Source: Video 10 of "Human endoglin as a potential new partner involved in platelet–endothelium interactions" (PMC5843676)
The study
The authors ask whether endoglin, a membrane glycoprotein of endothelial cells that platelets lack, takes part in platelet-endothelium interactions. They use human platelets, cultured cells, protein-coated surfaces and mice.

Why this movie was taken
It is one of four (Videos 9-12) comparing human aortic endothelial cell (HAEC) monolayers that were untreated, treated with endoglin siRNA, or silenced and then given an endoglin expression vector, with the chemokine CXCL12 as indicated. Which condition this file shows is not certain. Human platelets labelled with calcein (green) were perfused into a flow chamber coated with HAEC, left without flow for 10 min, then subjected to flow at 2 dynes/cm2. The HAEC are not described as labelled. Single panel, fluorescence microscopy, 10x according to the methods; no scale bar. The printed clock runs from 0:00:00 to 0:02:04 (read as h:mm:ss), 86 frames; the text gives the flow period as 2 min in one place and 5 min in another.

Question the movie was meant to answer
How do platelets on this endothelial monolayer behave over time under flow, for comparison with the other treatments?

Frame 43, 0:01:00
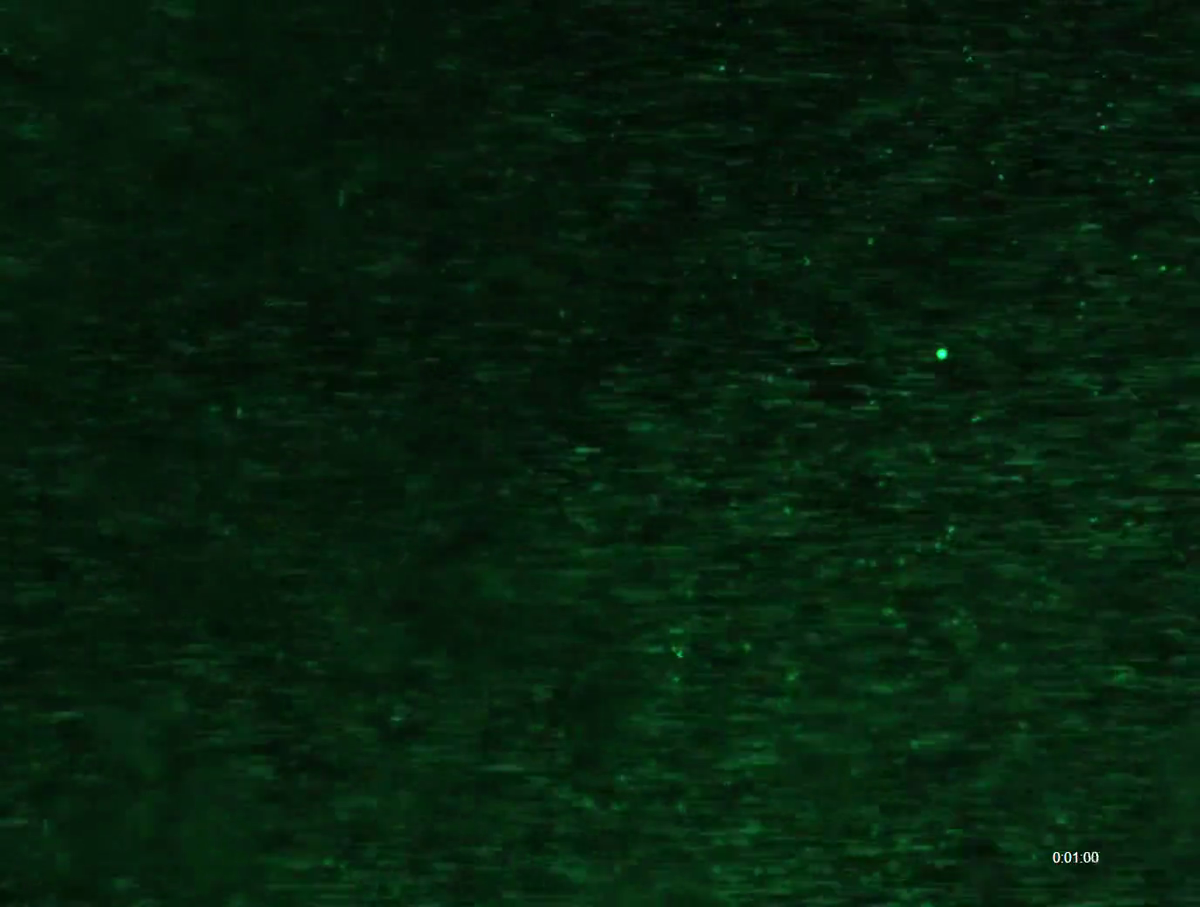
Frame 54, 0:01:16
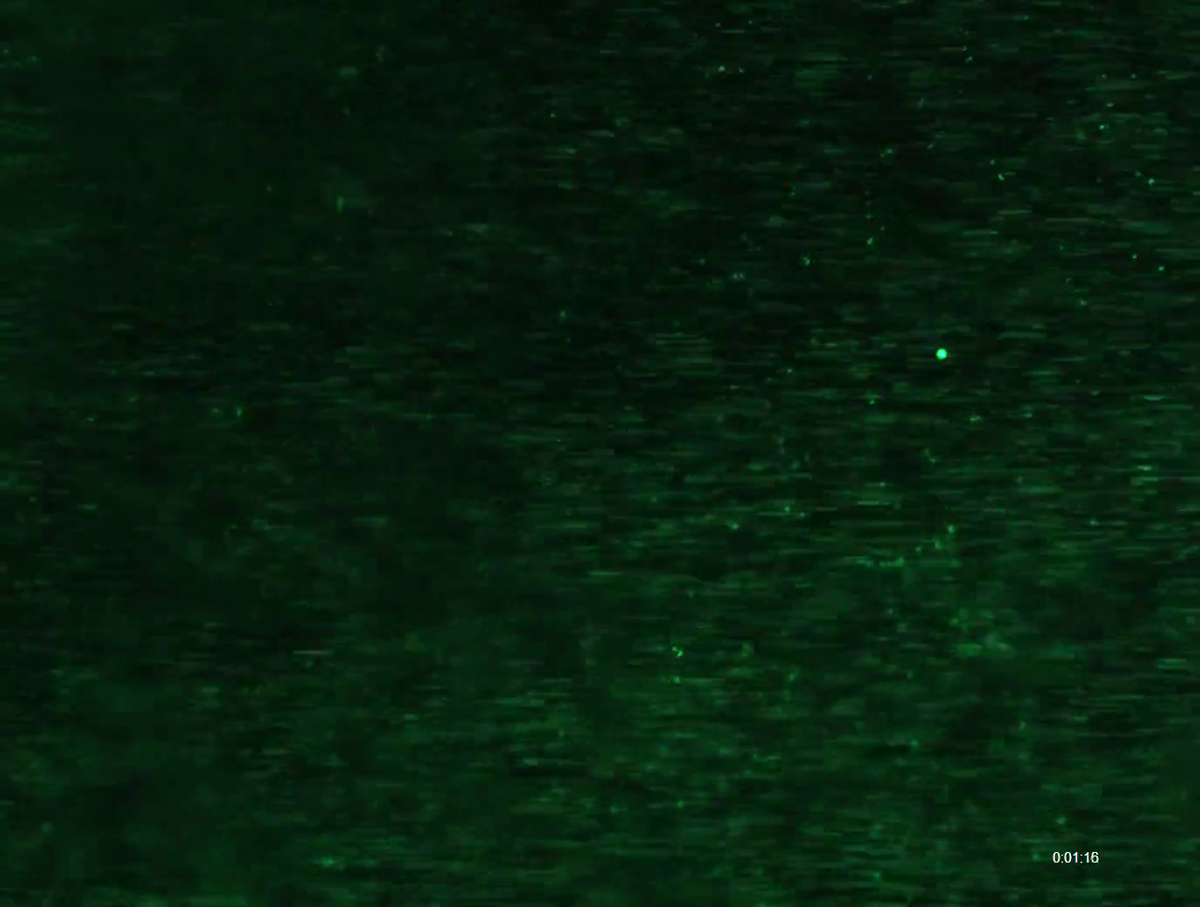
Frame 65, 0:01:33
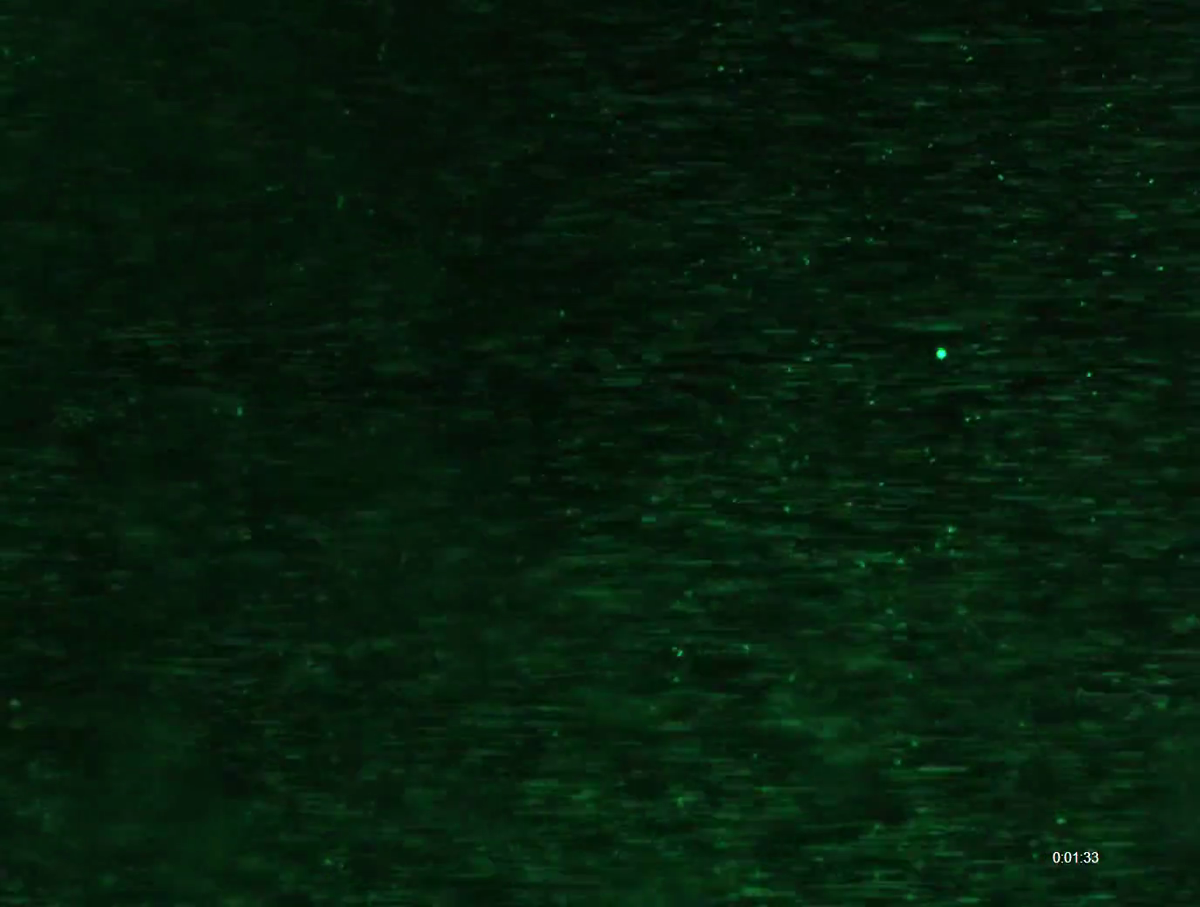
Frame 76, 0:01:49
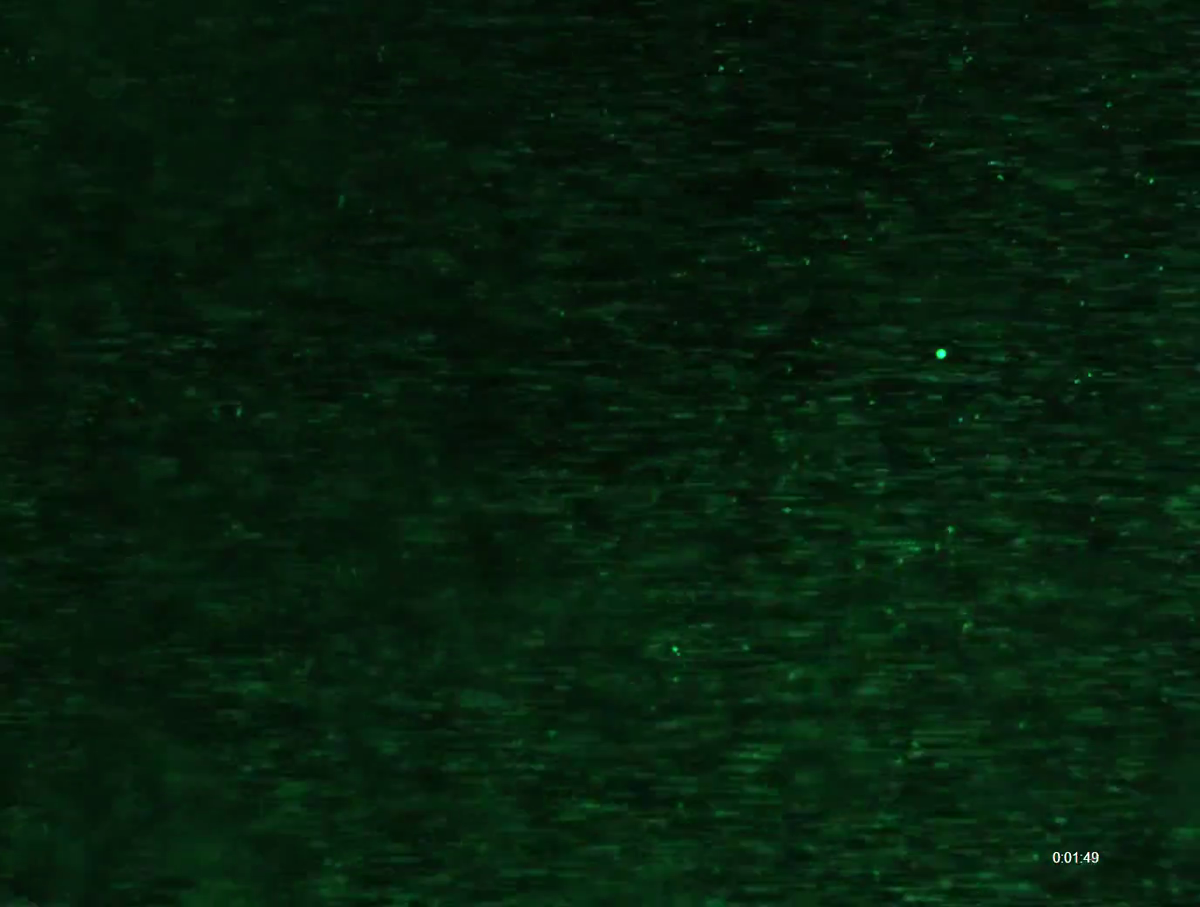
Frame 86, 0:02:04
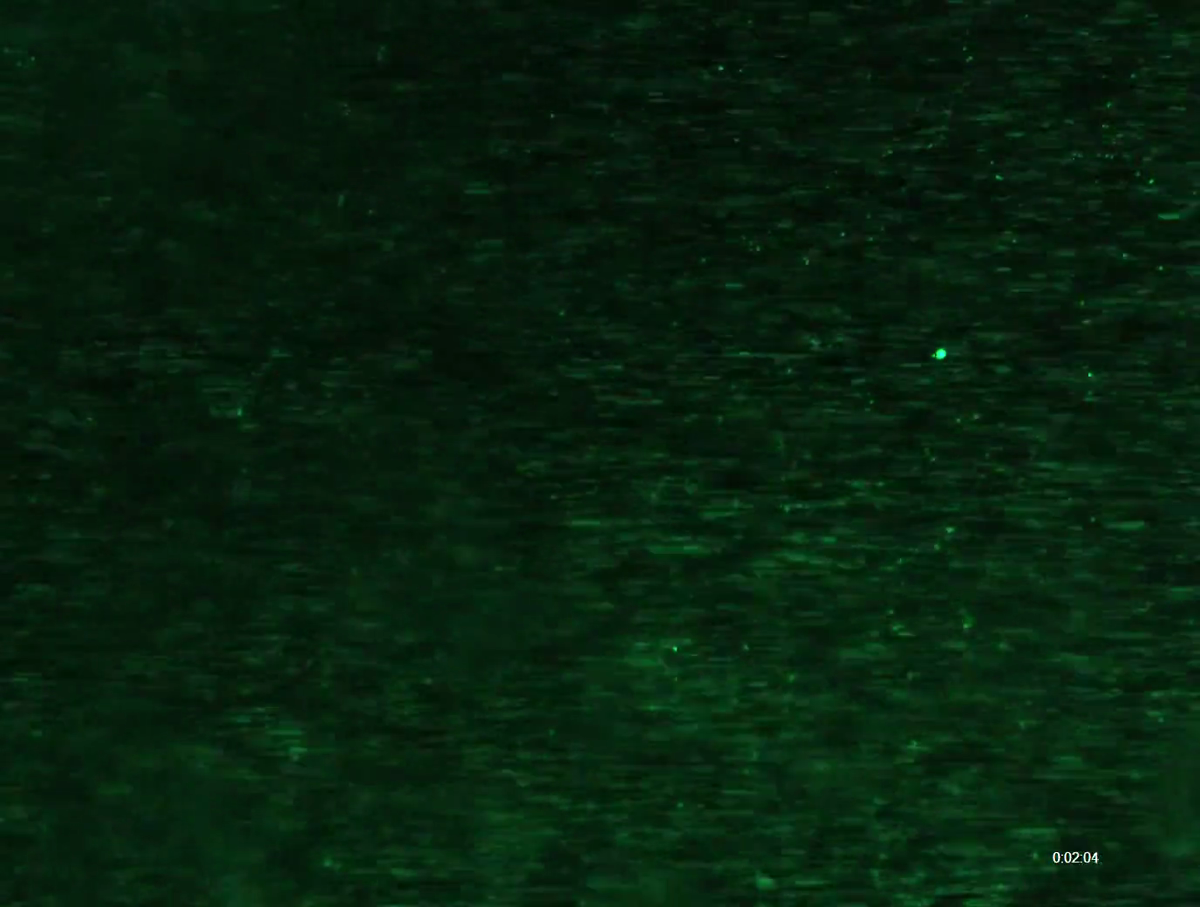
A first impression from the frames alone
A bound pair separates: one platelet creeps along the flow axis, then nearly stops, while its partner stays fixed. Seen: one compact point becomes two-lobed by about 0:00:55. By 0:01:33 it is two points with a clear gap. One keeps its place while the other travels about one and a half brightest-body diameters over roughly a minute and slows near 0:01:55. Free platelets cross far larger distances within one exposure, so this is neither transit nor stage drift. Known: platelets can translocate on yielding bonds and can pull out membrane tethers under flow. Inference: slowing at nearly constant drag would suit a tether approaching its limit or a platelet reaching a more adhesive spot. Simple bond turnover would more naturally give steady or stop-start creep. Two touching platelets with such different mobility also suggest that bond type or activation differs between individual platelets, or that ligand varies over a few micrometres.

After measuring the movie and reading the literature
Touching platelets part; one creeps, then slows
In one pair of platelet-sized spots on cultured endothelium under flow, one spot pulls away slowly with a pause, a run and a slow-down while its neighbour almost stays put; most other slowly creeping spots in four movies also paused at least once, but why is untested.

What cannot be settled comes first. No receptor was blocked, no membrane or VWF label was used, and flow was not stopped, so the mechanism is untested. Flow direction could not be measured in this movie.

The separation is real for one pair. A compact spot near x 975, y 418, present from the start, shows two lobes from about frame 38-39. By frame 85 one spot has moved 16 px left and its partner about 3 px left and 2 px up; the gap grows from 4.3 to 17.5 px. The path is continuous and 121 held spots shift by a median of 0.6 px, so drift and successive platelets are excluded.

The time course is pause, run and slow-down: 0.13 px/s, then none for about 15 s, then 0.35-0.46, then 0.09. On non-overlapping points a sigmoid beats a line and a saturating curve. The reader wrote that stop-start creep would suit bond turnover; that is closer to what is seen. A tether could still explain the last slowing, and the reader's constant drag is not assured, because Methods describe 1 then 2 dynes/cm2.

Does it generalise? Of 26 left-moving spots in four movies, 24 paused at least once around a run, against roughly 10-34% expected by movie from steady creep plus noise; only 10 of 26 paused on both sides or mid-run. Pauses are therefore common, but the full pattern is not the rule. Unequal mobility of touching spots is claimed for one pair only. Video 9 has a weak similar case, and Video 11 one train of spots that may be on a string.

The legend says left to right. Creepers >5 px run 6 left, 0 right here and 10 left, 1 right in the sisters. Free-platelet shifts point left in Video 12's ramp and mostly in early Video 9, and Video 9 chains are 34 left, 15 right. Several other measurements are mixed or opposite. I infer downstream creep; it is not shown.

The paper plots bound platelets only, in Fig. 3C and Supplemental Fig. 1D. Stop-start translocation beside static platelets is known on VWF (PMC5527092). What remains is one pair on CXCL12-treated aortic endothelium: a new case of a known kind, of low interest.

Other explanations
1. Membrane tether or protrusion reaching its limit (~17%). FOR: the last phase slows; the partner sits at the trailing end. AGAINST: a saturating curve alone fits worse over f39-84 (AICc 18.8 against 0.7) and does not give a pause before the fastest run. From f58 on, exponential (-46.4) and run-then-stop (-54.3) both fit far better than linear (-1.9), on correlated points, so a tether for the last phase is not excluded. No line is seen between spots (39.3 against 31.1-37.2 offset), but 10x calcein would probably miss one.
2. VWF or similar string (~15%). FOR: one in-line train of 3-4 spots in Video 11 shifts and then anchors (n=1). AGAINST: A and B differ by 3-4 px in y and B hardly follows; VWF staining after CXCL12 is basal.
3. Change in flow (1 to 2 dynes/cm2 in Methods) setting off the run (~8%). Not excluded; neighbours did not move, and creepers run at mostly different times.
4. Endothelial cell movement carrying platelets (~3%): nearby held spots are still.
5. Drift, compression, successive platelets (~2%): continuous paths and still neighbours.

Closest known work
PMC5527092 (opened by keyword), nearest: platelets on VWF translocate by stop/start rolling as GPIb-VWF bonds form and break; translocating and static platelets are counted together; 2.3-4.5 um/s. Same: stop-start motion, mixed mobility. Differs: purified VWF, whole blood, 1500/s; here endothelium at 2 dynes/cm2 and much slower in pixels. Left as new: one touching pair on CXCL12-treated HAEC with unequal mobility.
PMC8652131 (opened by keyword): platelets recruited to VWF strings on HUVEC at 2.5 dynes/cm2; histamine, fixed images, no motion in the passages returned.
PMC3612042 (opened by keyword): endothelial VWF strings; no pair motion in the passages returned.
PMC4928115 (abstract only): neutrophil tethers; breaking gives a forward microjump.
PMC5843676 (source, opened): not reported in what was read.

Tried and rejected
Measurements against or not supporting my reading:
- Flow direction in Video 10: frame 3-4 gave +16 px (r 0.088) and later pairs scatter in sign; averaged correlation favours left at 100-400 px in frames 4-15 but right at 50-200 px in frames 40-80; four-frame chains 0 left / 0 right.
- Sister movies: Video 11 early pairs mixed (+25, +130, -154); Video 12 8-9 is +114; Video 9 mixed after frame 6. Chains: Video 11 0/0, Video 12 1 left / 2 right. All r are low.
- Rightward creepers exist: >3 px, Video 10 2, Video 9 2, Video 11 1, Video 12 0.
- Sigmoid beats linear for still spots too (up to 108 AIC), so that test alone proves no steps.
- Pauses on both sides or within the run: only 10 of 26.
Rejected: wrong pair at 950,529; Video 8 direction control, dominated by static platelets; flux across the split, swinging ~900-3800; single-spot tracker on the pair.

